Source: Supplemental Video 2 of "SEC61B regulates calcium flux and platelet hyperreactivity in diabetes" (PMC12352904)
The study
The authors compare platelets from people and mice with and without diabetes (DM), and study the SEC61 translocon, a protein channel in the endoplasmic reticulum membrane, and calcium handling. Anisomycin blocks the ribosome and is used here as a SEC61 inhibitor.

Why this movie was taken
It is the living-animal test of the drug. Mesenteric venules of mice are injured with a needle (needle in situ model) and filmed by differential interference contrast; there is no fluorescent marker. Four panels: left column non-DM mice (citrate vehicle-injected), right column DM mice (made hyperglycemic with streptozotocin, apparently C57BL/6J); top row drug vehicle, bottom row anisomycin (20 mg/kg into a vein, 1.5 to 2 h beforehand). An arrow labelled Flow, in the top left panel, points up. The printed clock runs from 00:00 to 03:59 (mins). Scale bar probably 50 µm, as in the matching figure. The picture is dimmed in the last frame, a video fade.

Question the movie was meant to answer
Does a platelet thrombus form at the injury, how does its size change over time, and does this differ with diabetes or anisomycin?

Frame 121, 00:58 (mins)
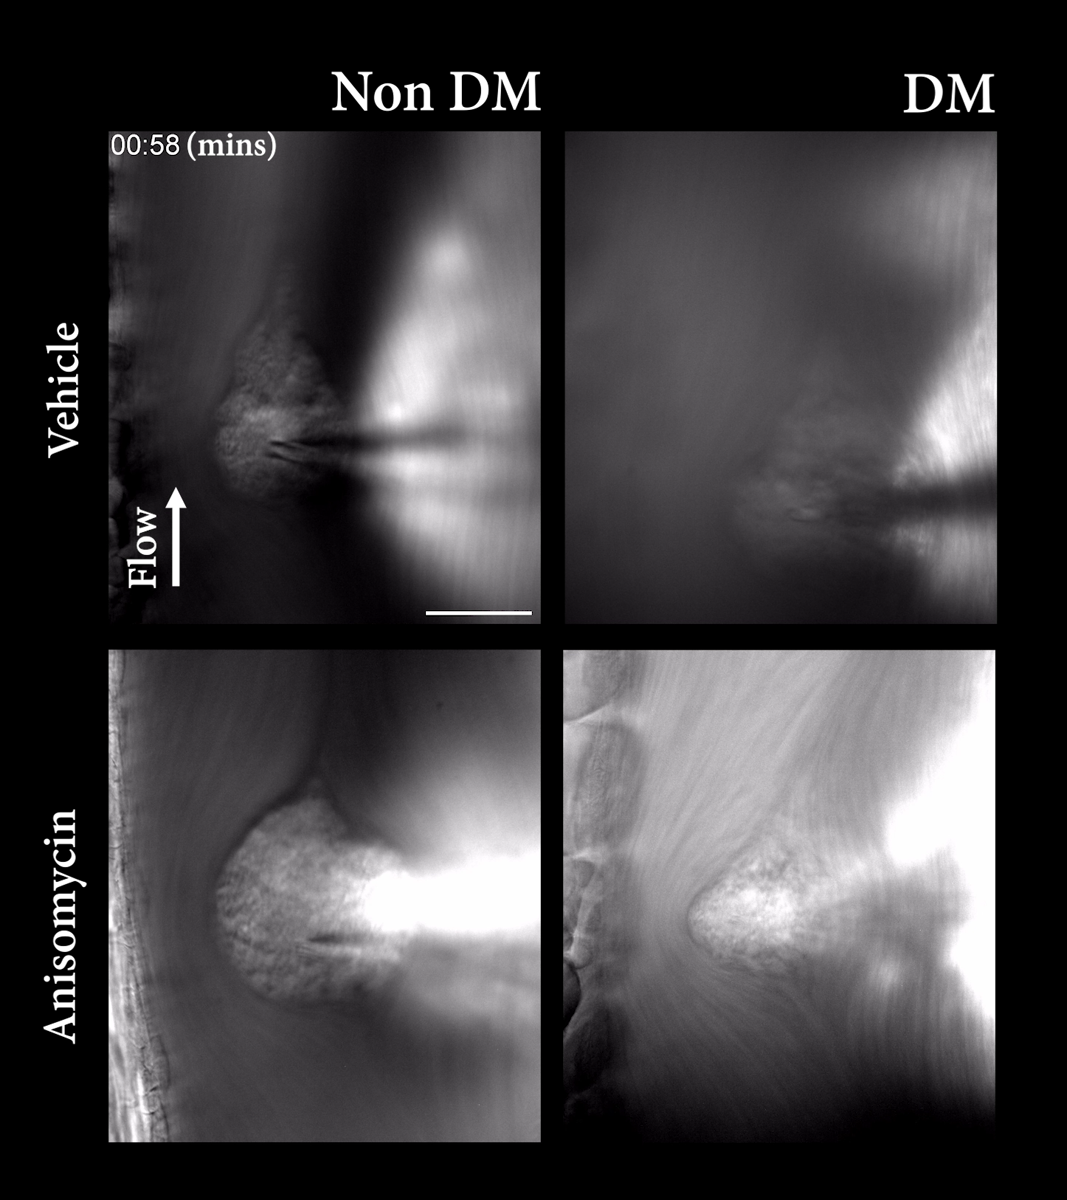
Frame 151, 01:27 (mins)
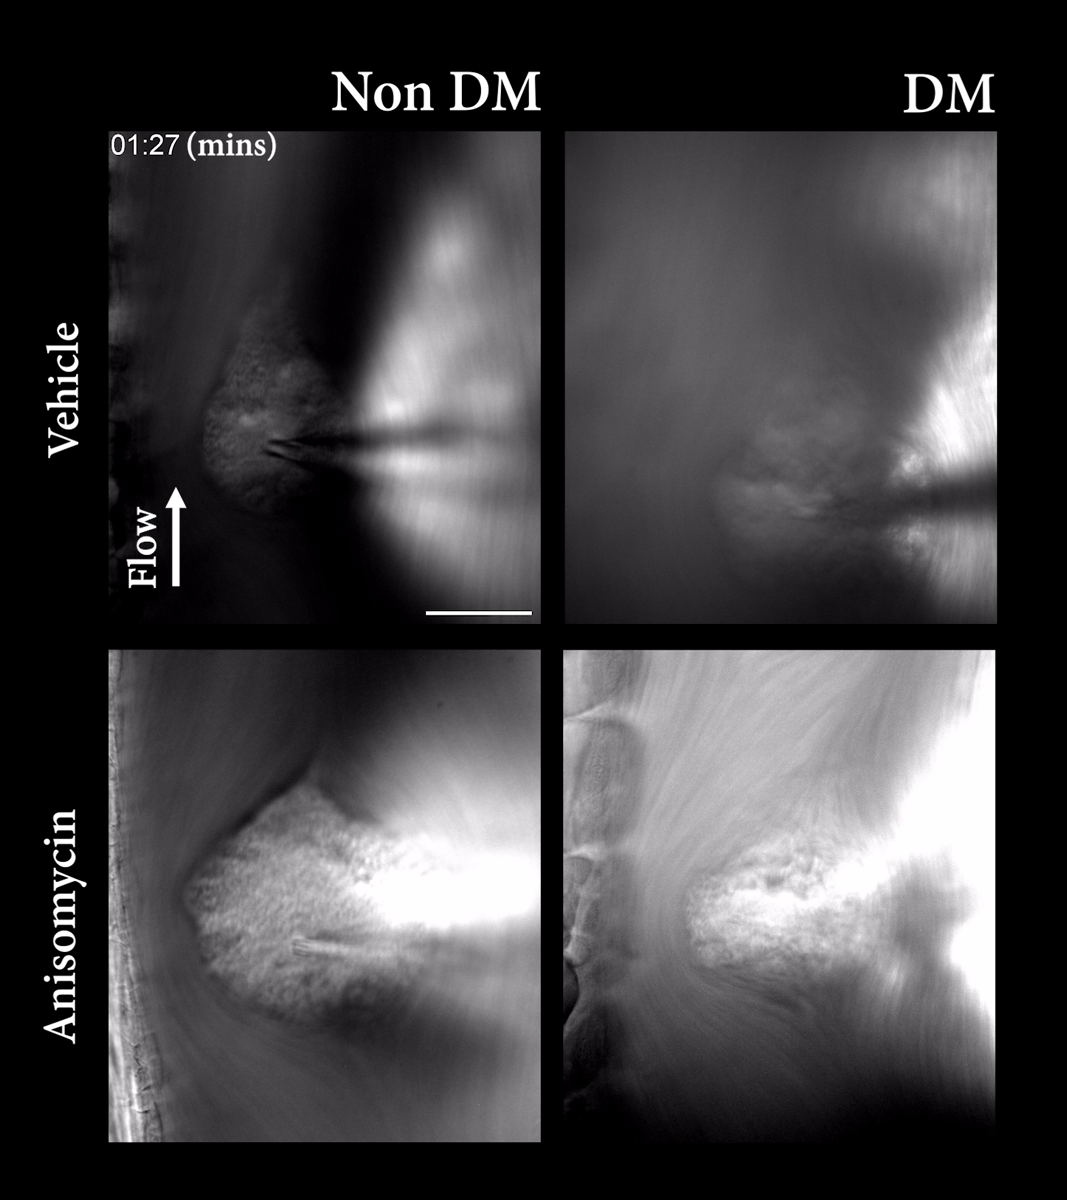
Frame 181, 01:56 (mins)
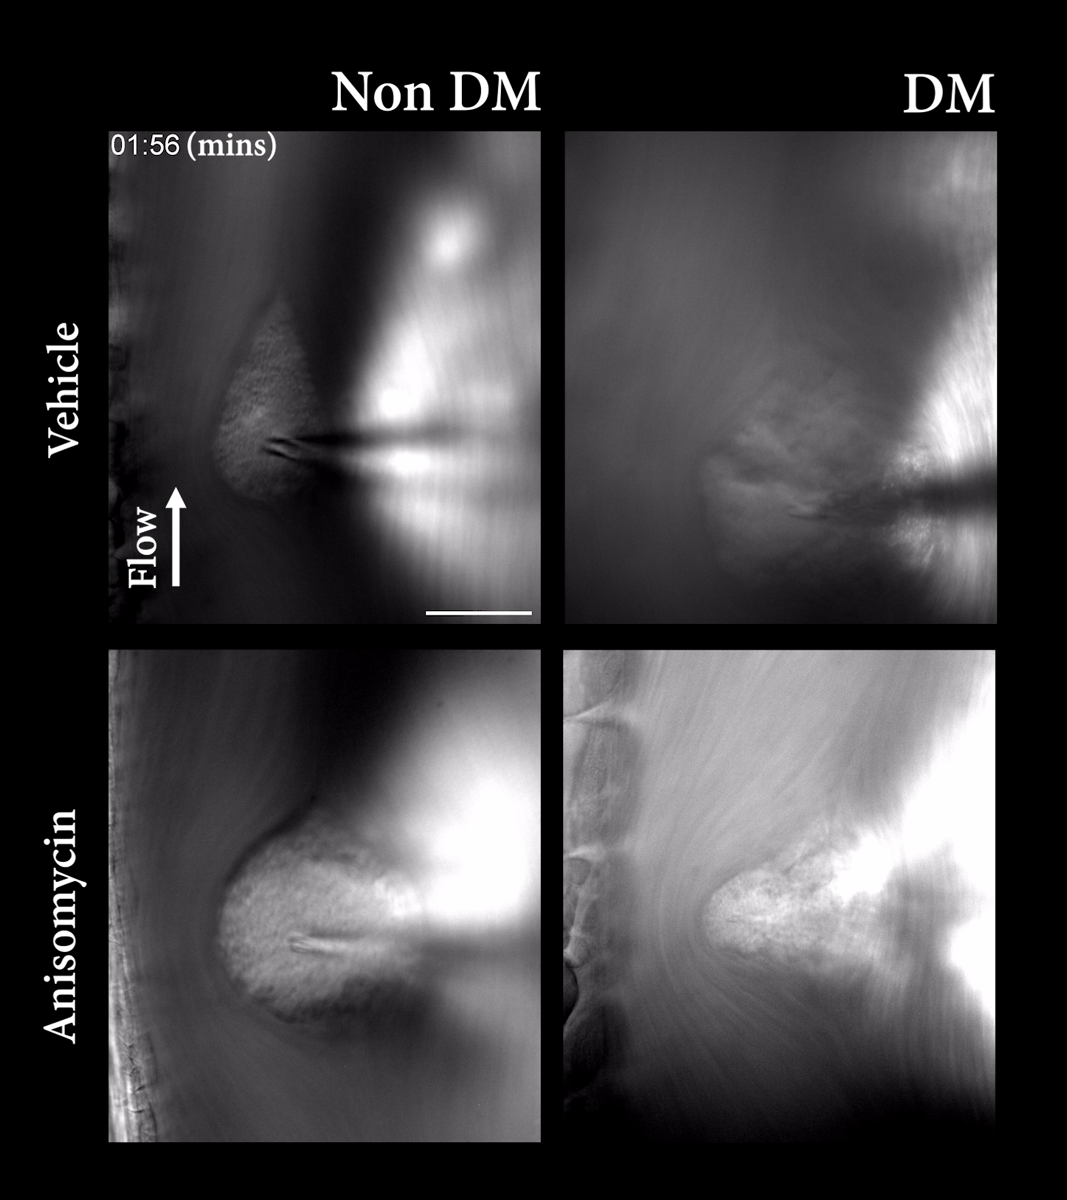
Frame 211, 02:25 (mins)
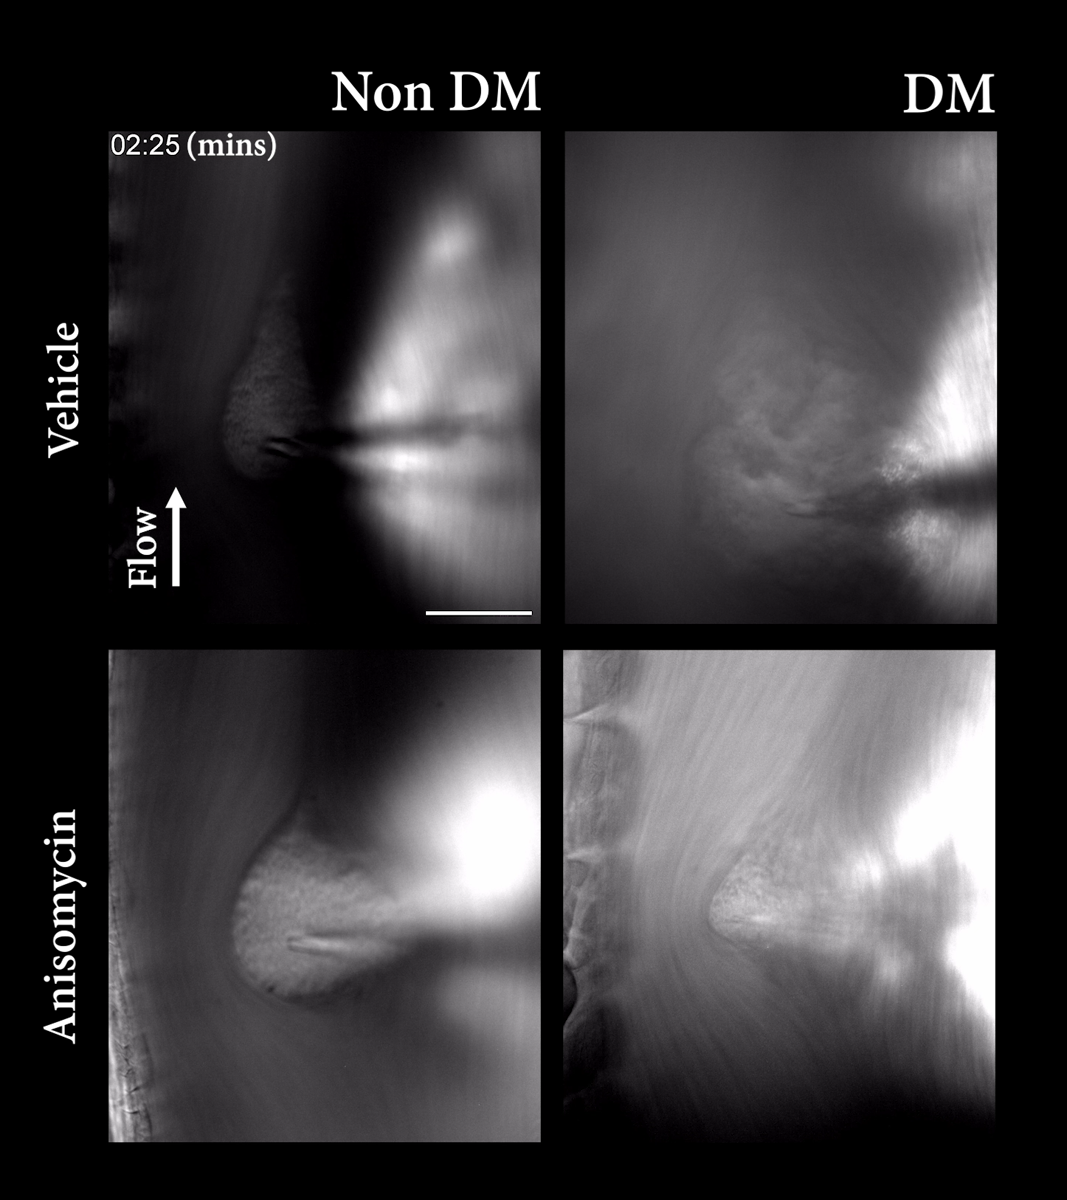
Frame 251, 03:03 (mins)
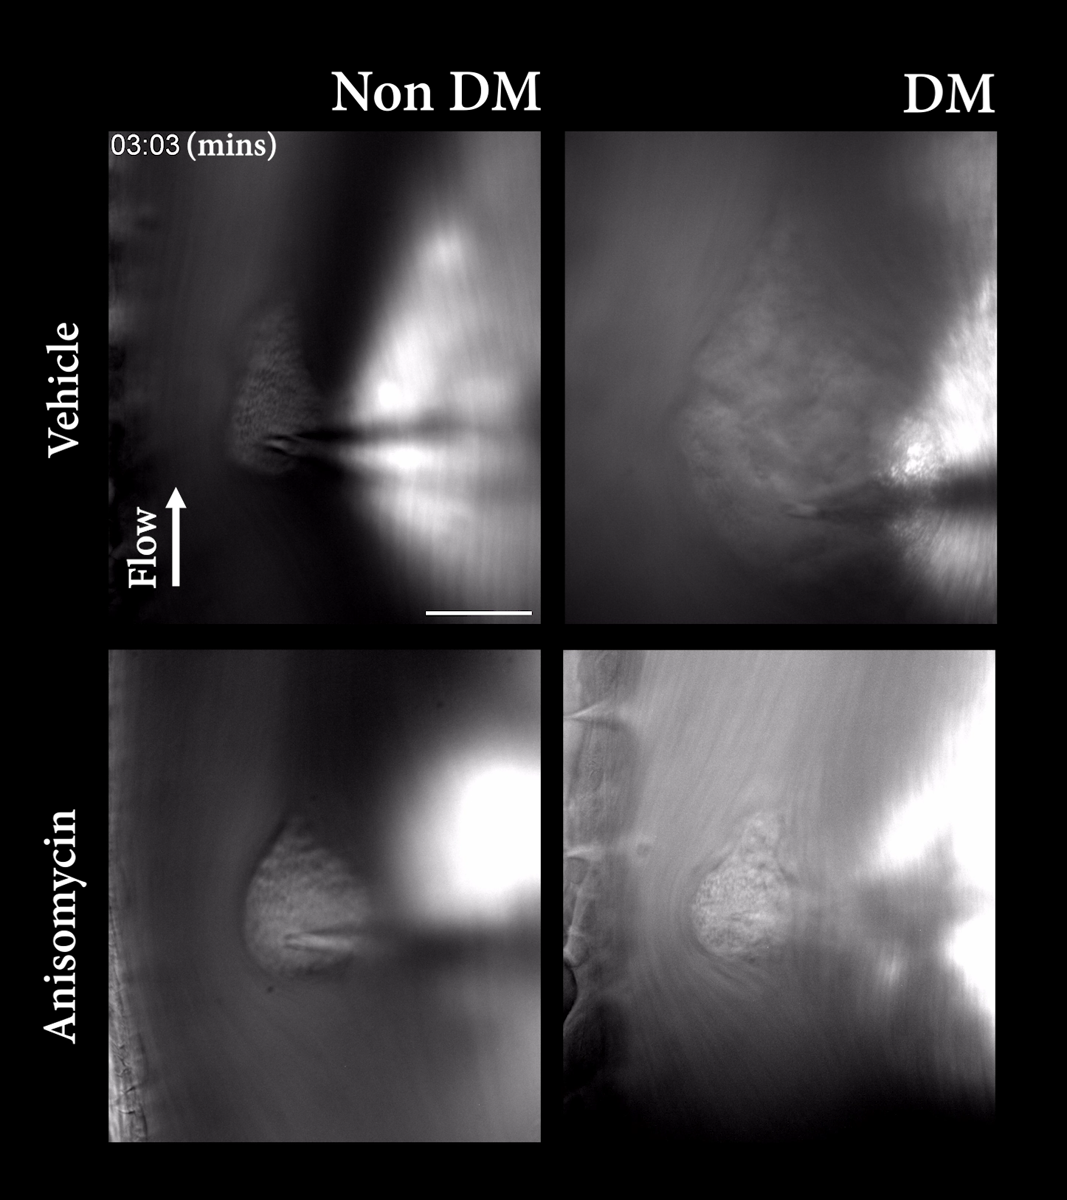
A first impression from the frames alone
Three thrombi in separate venules turn from growth to loss at almost the same clock time. Frames: all three grow until about 1:17 to 1:36, then lose area to about 2:44, although their sizes at the turn differ more than twofold and two are drug-treated. Known: non-diabetic aggregates in this model grow for about two minutes and then shed outer platelets. Inference: if size or shear alone set the turn, the largest thrombus should turn first. A shared time suggests a platelet-intrinsic clock, such as decay of integrin activation or a fixed delay to contraction, which the DM vehicle thrombus lacks or delays. That the treated DM thrombus follows the non-DM course is the most informative part. Three vessels could coincide by chance, and clock zero may not be the same time after needle entry.

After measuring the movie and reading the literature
Three clots peak together, then part ways
In a film of four mouse veins, three of the four clots on an inserted needle began to shrink at about 1:20 to 1:36, but two of those three later regrew and the paper's averages show no matching fall, so a built-in platelet timer is not supported.

What could not be tested comes first: one vessel per condition was filmed, and there is no measure of shear, integrin state or calcium. The cause of the turn is therefore open.

What is seen is this. In three of four clots growth gives way to loss at nearly the same clock time. By hand outline the non-DM vehicle clot peaks at 86 s (4,700 um2), DM anisomycin at 86 s (4,900) and non-DM anisomycin at 86 to 96 s (9,800). The flow-facing edge agrees to one picture, and new pictures come only every 10 s. By 163 s they have lost 51, 81 and 65% of peak area. The untreated diabetic clot advances throughout.

The proposed meaning, a clock within the platelets, is not supported. The common course does not last: two of three clots regrow, the non-DM vehicle clot to about its first peak, while the third keeps shrinking. The paper's averages, from 3 to 5 mice per group and 6 to 8 clots per mouse, move by about +11, +4 and -13% between 90 and 150 s. Had every clot followed the filmed course, the means would have fallen by 43, 59 and 76%, and by 19 to 40% even with 30% scatter in time. Finally, the argument that the largest clot should turn first takes size for shear; only one clot was in fact larger.

Some evidence goes the other way. The DM anisomycin average does peak at 90 to 120 s and decline, and the non-DM vehicle average dips at 120 s. Nor can scattered timing alone explain the flat non-DM anisomycin average; most clots must shed less than the one shown. The averages thus show that the filmed clots are not typical. They do not measure turning times. All four averages slow by 60 to 120 s, untreated diabetes included, so that group does not lack the timescale.

The rise and fall is known. Ju and colleagues reported it in this model, with loss of outer platelets after 120 s and a drug that made diabetic clots smaller and less stable. Wen and colleagues described repeated cycles of growth and loss, and a shear-driven brake on platelets. What remains new is a coincidence among three chosen clips.

I favour ordinary shell instability with chance agreement (about 75%) over a timer (about 7%). The other movie is an in vitro assay and cannot decide.

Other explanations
1. Platelet-intrinsic clock, absent or delayed in DM vehicle. For: 3 of 3 turning clots within about 20 s; DM-anisomycin mean peaks at 90 s. Against: divergence after 163 s, no deep fall in any of 3 group means, peak times of the means differ (210, 150 and 90 s), slowing also present in the DM-vehicle mean, turn at 120 s in the earlier paper. About 7%.
2. Turn set by size or shear. For: Wen et al. link shear at the clot edge to a cGMP brake that speeds dissolution. The finding's counter-argument (largest should turn first) does not test this, because shear depends on vessel width, flow and protrusion, none measured. Against: no direct evidence here; the twofold larger clot did not turn earlier. About 10% as the main timing cause; it may also drive the loss in the best explanation.
3. Contraction instead of shedding. For: non-DM vehicle outline becomes smoother between 96 and 163 s. Against: area losses of 51-81% are large; >95% of platelets in this model lack detectable P-selectin. Neither shedding nor contraction was followed platelet by platelet. About 5% as the main cause.
4. Artefact: four clips on one printed clock, uncertain clock zero (an aggregate is already visible in non-DM vehicle at 00:00), saturation. Limits the precision of the synchrony but does not make the rise and fall. About 3%.
Chance estimate: if turns were spread evenly over 60-150 s (assumed), three fall within 20 s about 12% of the time and within 10 s about 3-4%. The clips are chosen examples.

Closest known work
Nearest: PMC5852038 (Ju 2018, opened, passages; its figures and movies not seen). Same needle model: non-diabetic aggregates accrue over 0-120 s and then lose outer-shell platelets; diabetic ones become 3- to 4-fold larger over 4 min; PI3K-beta inhibition in diabetic mice cuts area 80% at the 60 s peak and reduces stability. Same: rise and fall, and a drug that makes diabetic clots small and less stable. Different: other drug; no claim about a shared turning time.
PMC6191445 (Wen 2018, opened, passages): cremaster arterioles; cycles of aggregation and disaggregation with sequential rises and falls of size; time to maximum and half-dissolution measured per thrombus; a shear-driven cGMP brake alters dissolution but not time to maximum. Different vessel and injury, no diabetes.
PMC9604507 (Zou 2022 review, opened, passages): reversible integrin activation and transient shell adhesion.
PMC12352904 (source, opened): as above.
Left as new: only the coincidence of turning in 3 chosen clips, and regrowth in 2 of them, neither of which is more than an anecdote.

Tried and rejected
Automatic texture segmentation at fixed threshold: usable in 1 of 4 panels, replaced by hand outlines. Clock strip was cropped wrongly; times rely on the supplied list and full frames. DM vehicle was not outlined; only its edge was followed. Scatter of turning times as the sole reason for flat means: rejected for non-DM anisomycin, since even 60% scatter predicts a fall. That simulation assumes every clot has the filmed shape and uses means read by eye. Seven searches gave no report of a size-independent turning time in titles and openings; open papers only.

